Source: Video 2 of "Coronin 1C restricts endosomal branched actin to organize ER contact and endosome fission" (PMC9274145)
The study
The authors use live confocal imaging of cultured COS-7 cells to ask how branched actin and its regulators behave on late endosomes. These endosomes have a round body (the vacuole) and can form a bud, which may separate from the vacuole (fission) to carry recycled cargo away.

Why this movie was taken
It is part of the basic description of actin-related proteins on budding endosomes, in cells with no knockdown or drug treatment. Cells were transfected with mCh-Rab7 (magenta, labels late endosomes) and ARP3-mEm (green, a subunit of the ARP2/3 complex, which nucleates branched actin). Strong overlap of the two colours looks white. There is one panel, a small magnified region of a cell, imaged on an Airyscan LSM 880 every 2 s and played at 2 frames/s. No clock is visible in the supplied frames. The authors' arrows mark places of interest. Scale bar 1 µm.

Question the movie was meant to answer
Where is the ARP3 signal on a late endosome and its bud, and how does its distribution behave over time, including around any fission?

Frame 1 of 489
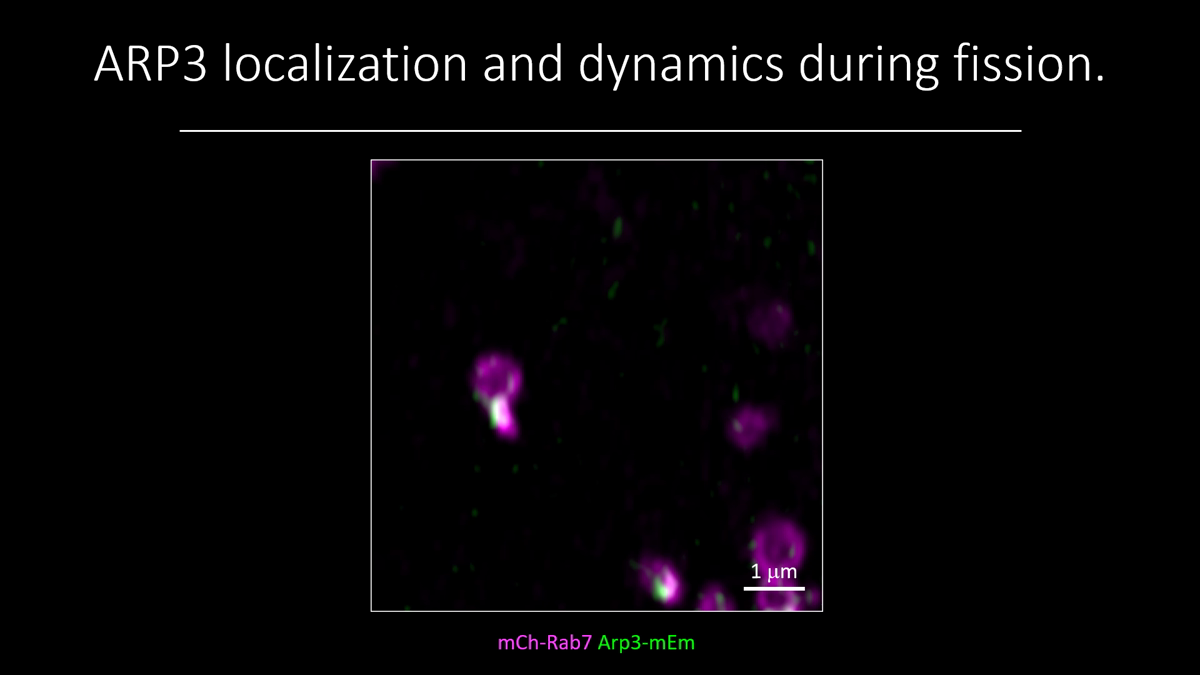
A late endosome sorts its contents by keeping material bound for degradation in its round vacuole while gathering membrane proteins to be recycled into a bud. From other work, the WASH complex on endosomal membrane activates ARP2/3, which starts new actin filaments as branches from existing ones. The resulting network can help hold a sorting domain together, shape the bud and push or pull on its membrane. Rab7 marks the endosomal membrane here, and ARP3 reports where the branching machinery sits, though not filaments directly. The movie asks whether ARP3 stays in one place on the bud or redistributes before the bud separates.

The best-resolved endosome already has a bud: a Rab7-ringed vacuole about 0.8 µm across carries a shorter, narrower projection that still appears joined to it. ARP3 is strongly concentrated on this bud, mostly along one flank and near the junction with the vacuole, while the tip is mainly Rab7. The vacuole holds only small, weak ARP3 spots, as do several neighbours, and another endosome has one bright, lopsided patch. Branched-actin assembly is therefore probably confined to discrete membrane domains. Whether the ARP3 near the neck stabilises the bud or prepares its fission cannot be told from one frame.

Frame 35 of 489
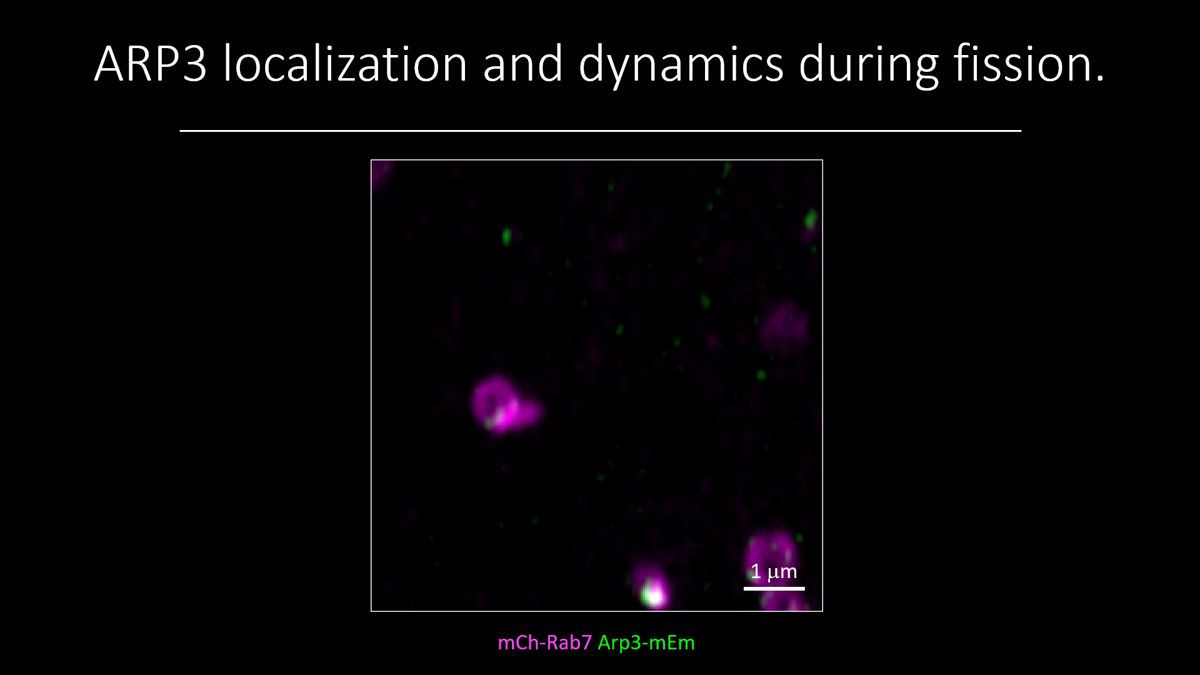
The endosome's bud is still joined to the vacuole, but the endosome has lost more than three quarters of its ARP3 signal, so the branching machinery is not a fixed coat on the bud. The projection has swung by nearly a right angle around the vacuole and is almost purely Rab7. A weaker ARP3 patch remains on the vacuole rim beside the bud's base. The whole change falls within one 2 s image step, because the opening image was simply held until now.

The neighbouring endosome keeps a bright, compact ARP3 patch, which argues against general bleaching. ARP2/3 may have left as the branched network disassembled, or its domain may have slid toward the junction. Part of it could also have rotated out of the focal plane, as the endosome clearly reoriented. Motor pulling on the bud or tumbling of the whole endosome could explain the swing. A new bud replacing the first cannot be excluded, and no fission is seen.

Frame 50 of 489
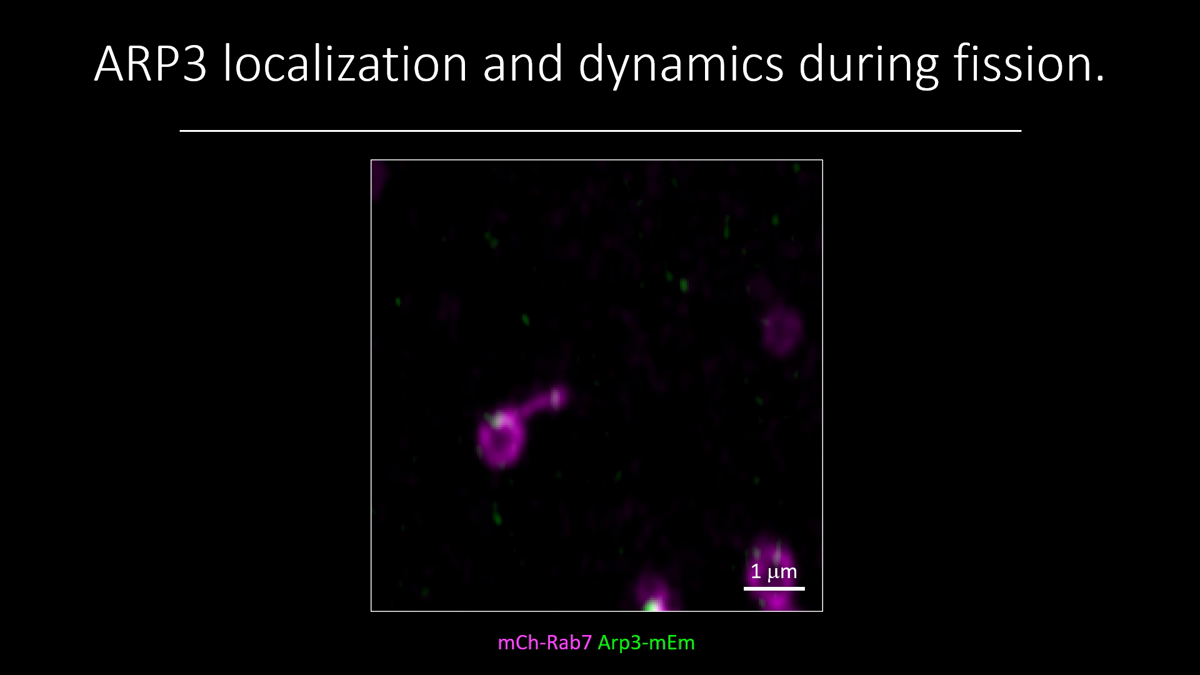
The bud has been drawn out into a thin tubule, still continuous with the vacuole. It now reaches about 0.95 µm from the vacuole rim, more than twice its length 2 s earlier, with a narrow Rab7-positive stalk and a swollen tip. The vacuole and tip have each moved about 0.55 µm, in nearly opposite directions, which suggests tension along the neck. Motors pulling the tip along a microtubule, the vacuole being pulled away, or both would fit. Part of the extra length could instead be a tilted bud swinging into the focal plane.

ARP3 now sits at both ends: a brighter patch on the vacuole rim beside the tubule's base and a smaller one at the tip, while the stalk has little. The basal patch supports a branched-actin domain persisting near the junction, where it could brace the neck. The tip patch may be a remnant carried outward or newly recruited ARP2/3. The thinned stalk may be easier to cut, but fission has not occurred.

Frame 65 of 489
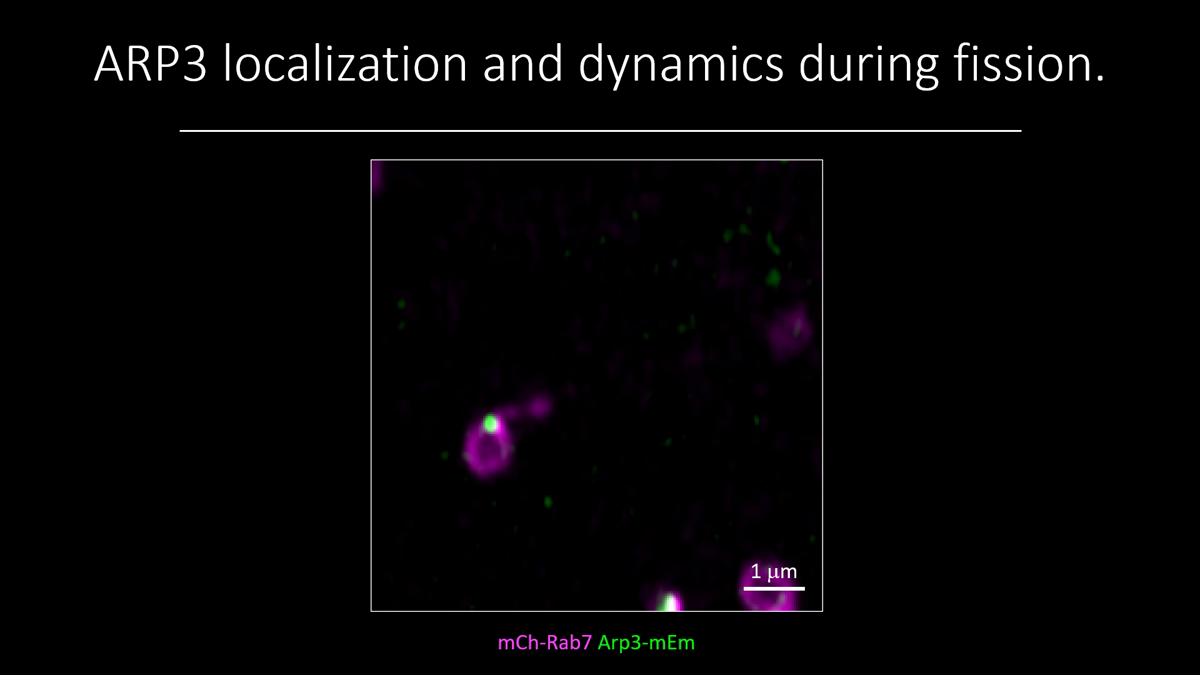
The endosome has concentrated ARP3 into one bright, compact spot about 0.25 µm across at the tubule's base on the vacuole, while the tip has lost its patch. The switch occurs between successive 2 s images, so ARP2/3 is redistributing quickly. Local recruitment, probably through WASH, or coalescence of the looser patch could produce it. The small tip pool seems too weak to account for the brightening by itself, but a shift in focus could contribute. The loss at the tip shows that ARP3 there was transient.

The stalk is now fainter and beaded, with a weak Rab7 stretch just behind the tip, so the tubule may be thinning or partly tilting out of focus. Vacuole and tip have shifted together by about 0.25 µm and kept their spacing, which suggests they are still tethered. ARP3 thus builds up near the neck before any clear separation, which fits either bracing the neck or preparing its scission.

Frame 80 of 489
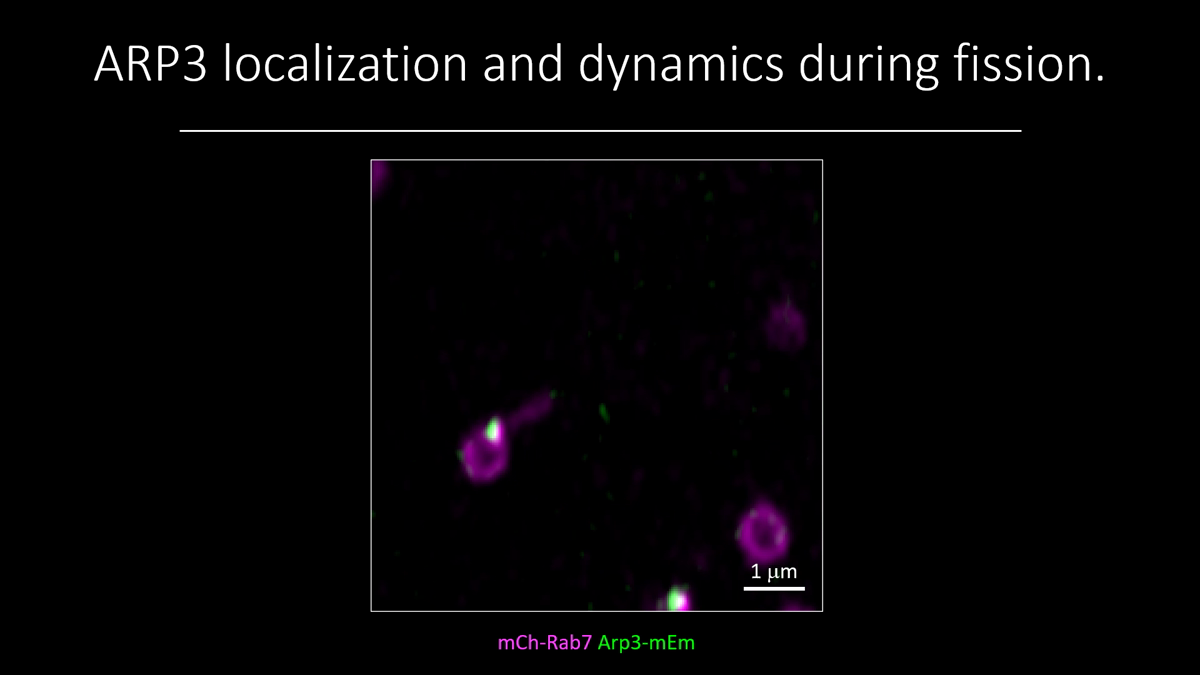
The tubule is still attached, so the compact ARP3 domain at its base has not led to immediate fission. The bud has lost its swollen tip and become a straighter, more even Rab7 tubule, about 0.9-1 µm long, only slightly longer than before. Membrane from the bulb probably flowed back along the stalk under tension, and the vacuole has drawn back slightly from the tip. The earlier beading was therefore not a lasting step toward scission, though tilt through the focal plane could contribute. Rab7 is weak where the tubule meets the vacuole, so a very narrow neck is possible.

ARP3 stays bright at that junction, now slightly elongated, while the stalk has almost none. The domain thus keeps its place as the bud changes shape, fitting a branched-actin brace at the neck.

A neighbouring vacuole with only weak ARP3 spots has probably moved nearly 1 µm, consistent with motor transport that needs no large ARP3 patch.

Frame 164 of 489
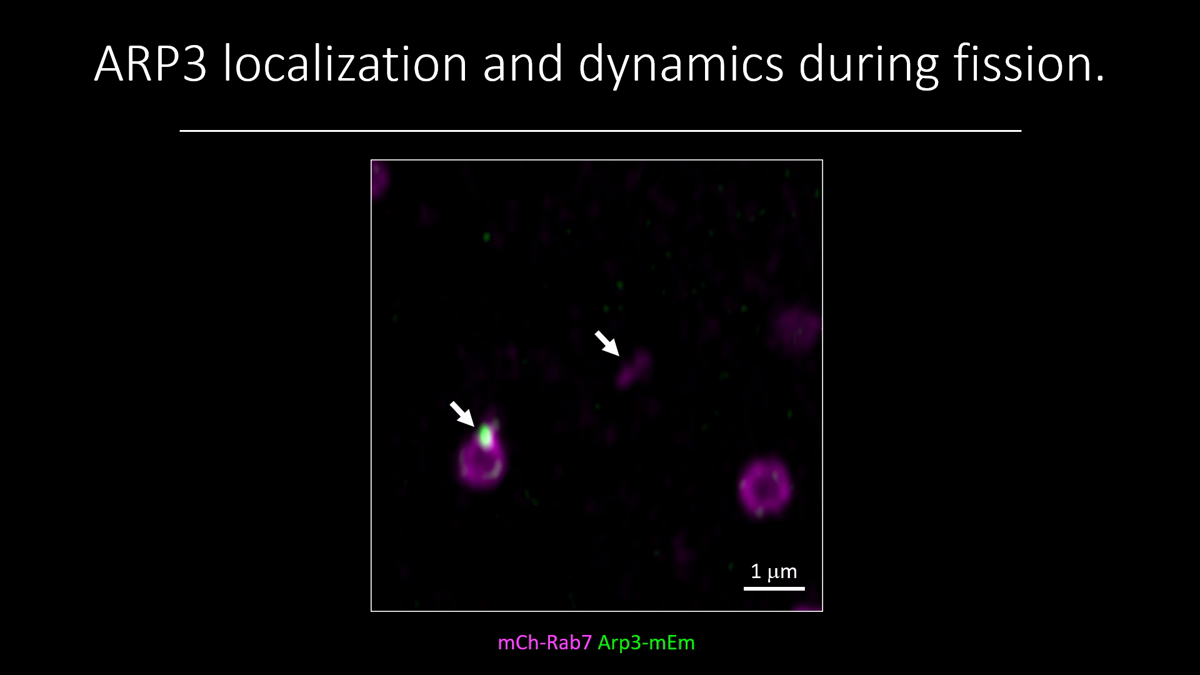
The endosome has very probably completed fission: its tubule is gone, and a free Rab7 carrier about 0.75 µm long now lies roughly 2 µm beyond the vacuole, along the direction in which the tubule pointed. It went from attached to separated between two successive images, the attached one having been held on screen, so if none were left out both scission and departure took at most 2 s. The carrier's centre lies nearly 1.9 µm from the tubule's, close to 1 µm/s, which fits motors on a microtubule. A tether too thin or out of focus to detect remains possible.

ARP3 stays behind as a bright, compact spot on the vacuole, while the carrier has no detectable ARP3. The branched-actin domain therefore marks the vacuole side of the break. A short Rab7 stub with weak ARP3 still projects beside the spot, so the cut probably fell at or just beyond the domain, where Rab7 was already weak. ARP3 was concentrated there before separation, which fits actin helping constrict or tension the neck, but its presence alone does not prove that it cuts the membrane. In other work, ER tubules contact the bud just before fission and set its place and timing, through TMCC1 on the ER and coronin 1C on the actin-bearing endosome (PMC9481738). Actin could thus help organise such a contact, which is unlabelled here.

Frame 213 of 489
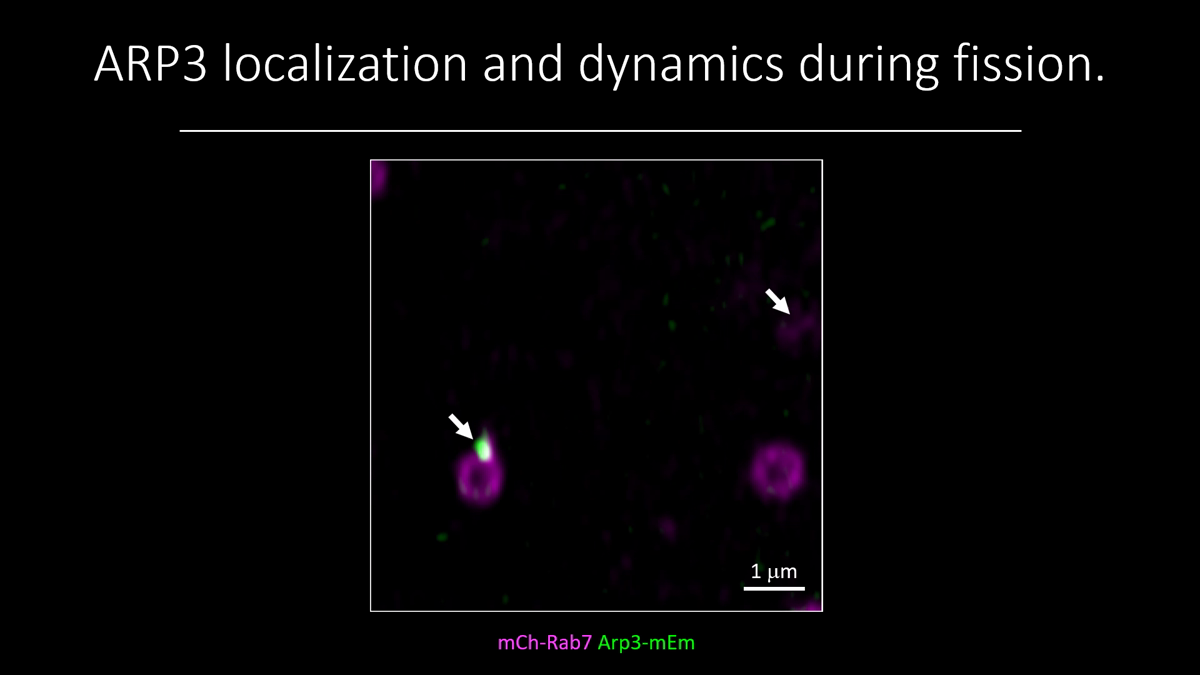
The separated carrier has probably kept moving away, and the ARP3 domain has stayed with the vacuole, which strengthens the case for true fission. The authors now mark a faint Rab7 structure more than 5 µm from the vacuole, about 2.8 µm beyond the carrier's last position, which is empty. Covering that distance in one 2 s image step, about 1.4 µm/s, would fit microtubule motors better than diffusion. Its identity is less certain, though, because a blurred Rab7 body already occupied almost the same place; the carrier may have reached that organelle or left the focal plane. No clear ARP3 patch accompanies it.

On the vacuole, ARP3 remains bright and compact beside a short, tapered Rab7 stub, and moves with the vacuole as it shifts about 0.25 µm. The branched-actin machinery therefore does not disperse immediately at scission. WASH remaining on the vacuole side could keep recruiting it, or the existing branched network could hold it there without fresh activation; WASH is not labelled, so the movie cannot tell. The site may be ready to support another bud, although no new tubule has grown.

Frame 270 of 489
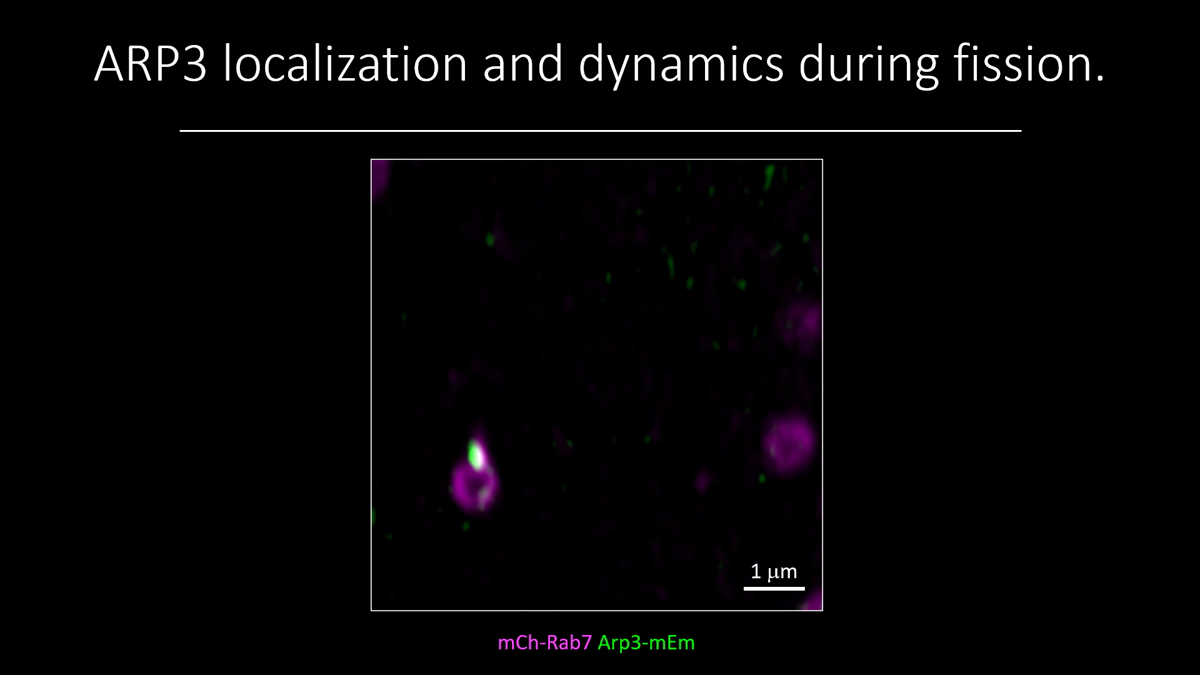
The vacuole keeps its branched-actin domain after fission: ARP3 remains bright at the base of the short Rab7 stub and looks slightly longer, about 0.4 µm. The previous image was held until now, so this is only one 2 s step of cell time. The vacuole shifts by about 0.1 µm and the domain moves with it, so ARP3 is anchored to this membrane, perhaps through WASH or the actin network already there, rather than to a fixed place in the cytoplasm. The stub has neither retracted nor grown into a new tubule, so persistent ARP3 alone does not quickly drive another bud.

A weaker ARP3 patch is now clearer on the opposite rim, which could be a second small recruitment site or a change in focus.

The Rab7 structure marked earlier now looks like a rounder body, which favours a pre-existing organelle there; the carrier itself cannot be picked out. The neighbouring vacuole has moved about 0.5 µm without a large ARP3 patch, again consistent with motor transport.

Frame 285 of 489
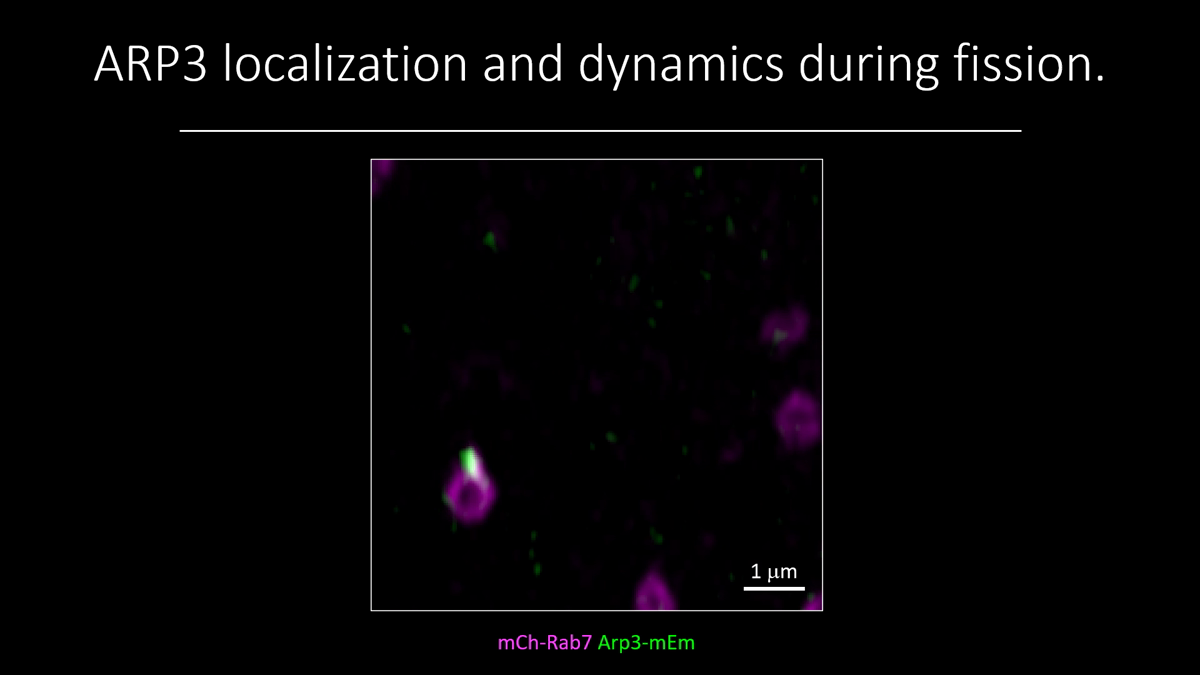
The vacuole keeps its branched-actin domain, but the Rab7 stub has probably pulled back slightly. Rab7 previously extended beyond the ARP3 patch, whereas ARP3 now reaches almost to the tip and continues weakly down one flank onto the vacuole rim. The leftover membrane may be relaxing into the vacuole while the actin domain holds its base, although a small tilt could look the same. The vacuole has shifted by about 0.2 µm with the domain still at its pointed end, further support for anchoring to this membrane. The weaker ARP3 patch on the opposite rim is gone, so it was either short-lived or left the focal plane.

The neighbouring vacuole has moved about 0.4 µm. A tapered late endosome has appeared nearby without a bright ARP3 patch, so a pointed Rab7 profile need not carry a large ARP2/3 domain; motor pulling could shape it. No new bud or second fission is seen.

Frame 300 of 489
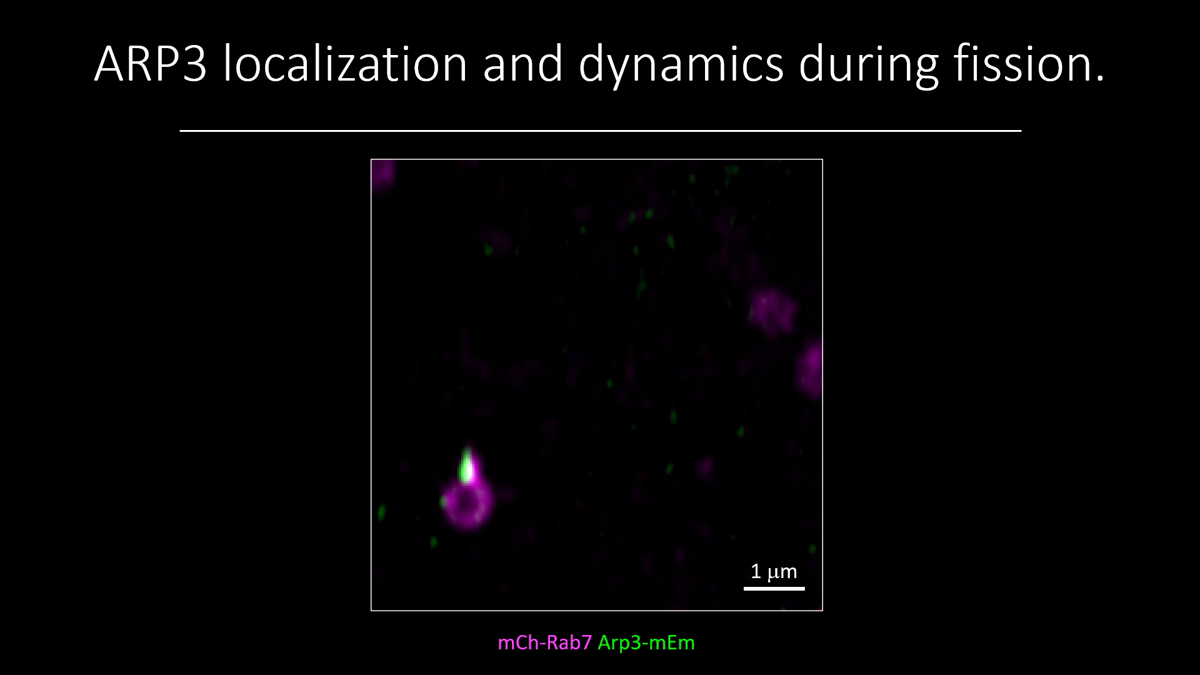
The vacuole still has a short bud-like stub, now set apart more sharply from a rounded body, so the slight retraction I suggested in the last note was probably tilt or a brief change of shape. The stub projects about 0.5 µm. Its tip has hardly moved while the vacuole's centre has shifted roughly 0.15 µm away from it, which suggests that the junction is being drawn out, perhaps because the tip is held by a microtubule or by actin.

ARP3 fills much of the stub as a narrow streak, with Rab7 mainly along the opposite flank, and the weak extension onto the vacuole rim beside it has faded. The branched-actin domain thus stays on the projection as its shape changes, probably bracing it or supporting regrowth, although no long tubule has formed. A small separate ARP3 spot persists on the vacuole's side without any bud.

The nearby tapered endosome has left the field or focal plane, so its fate is unknown.

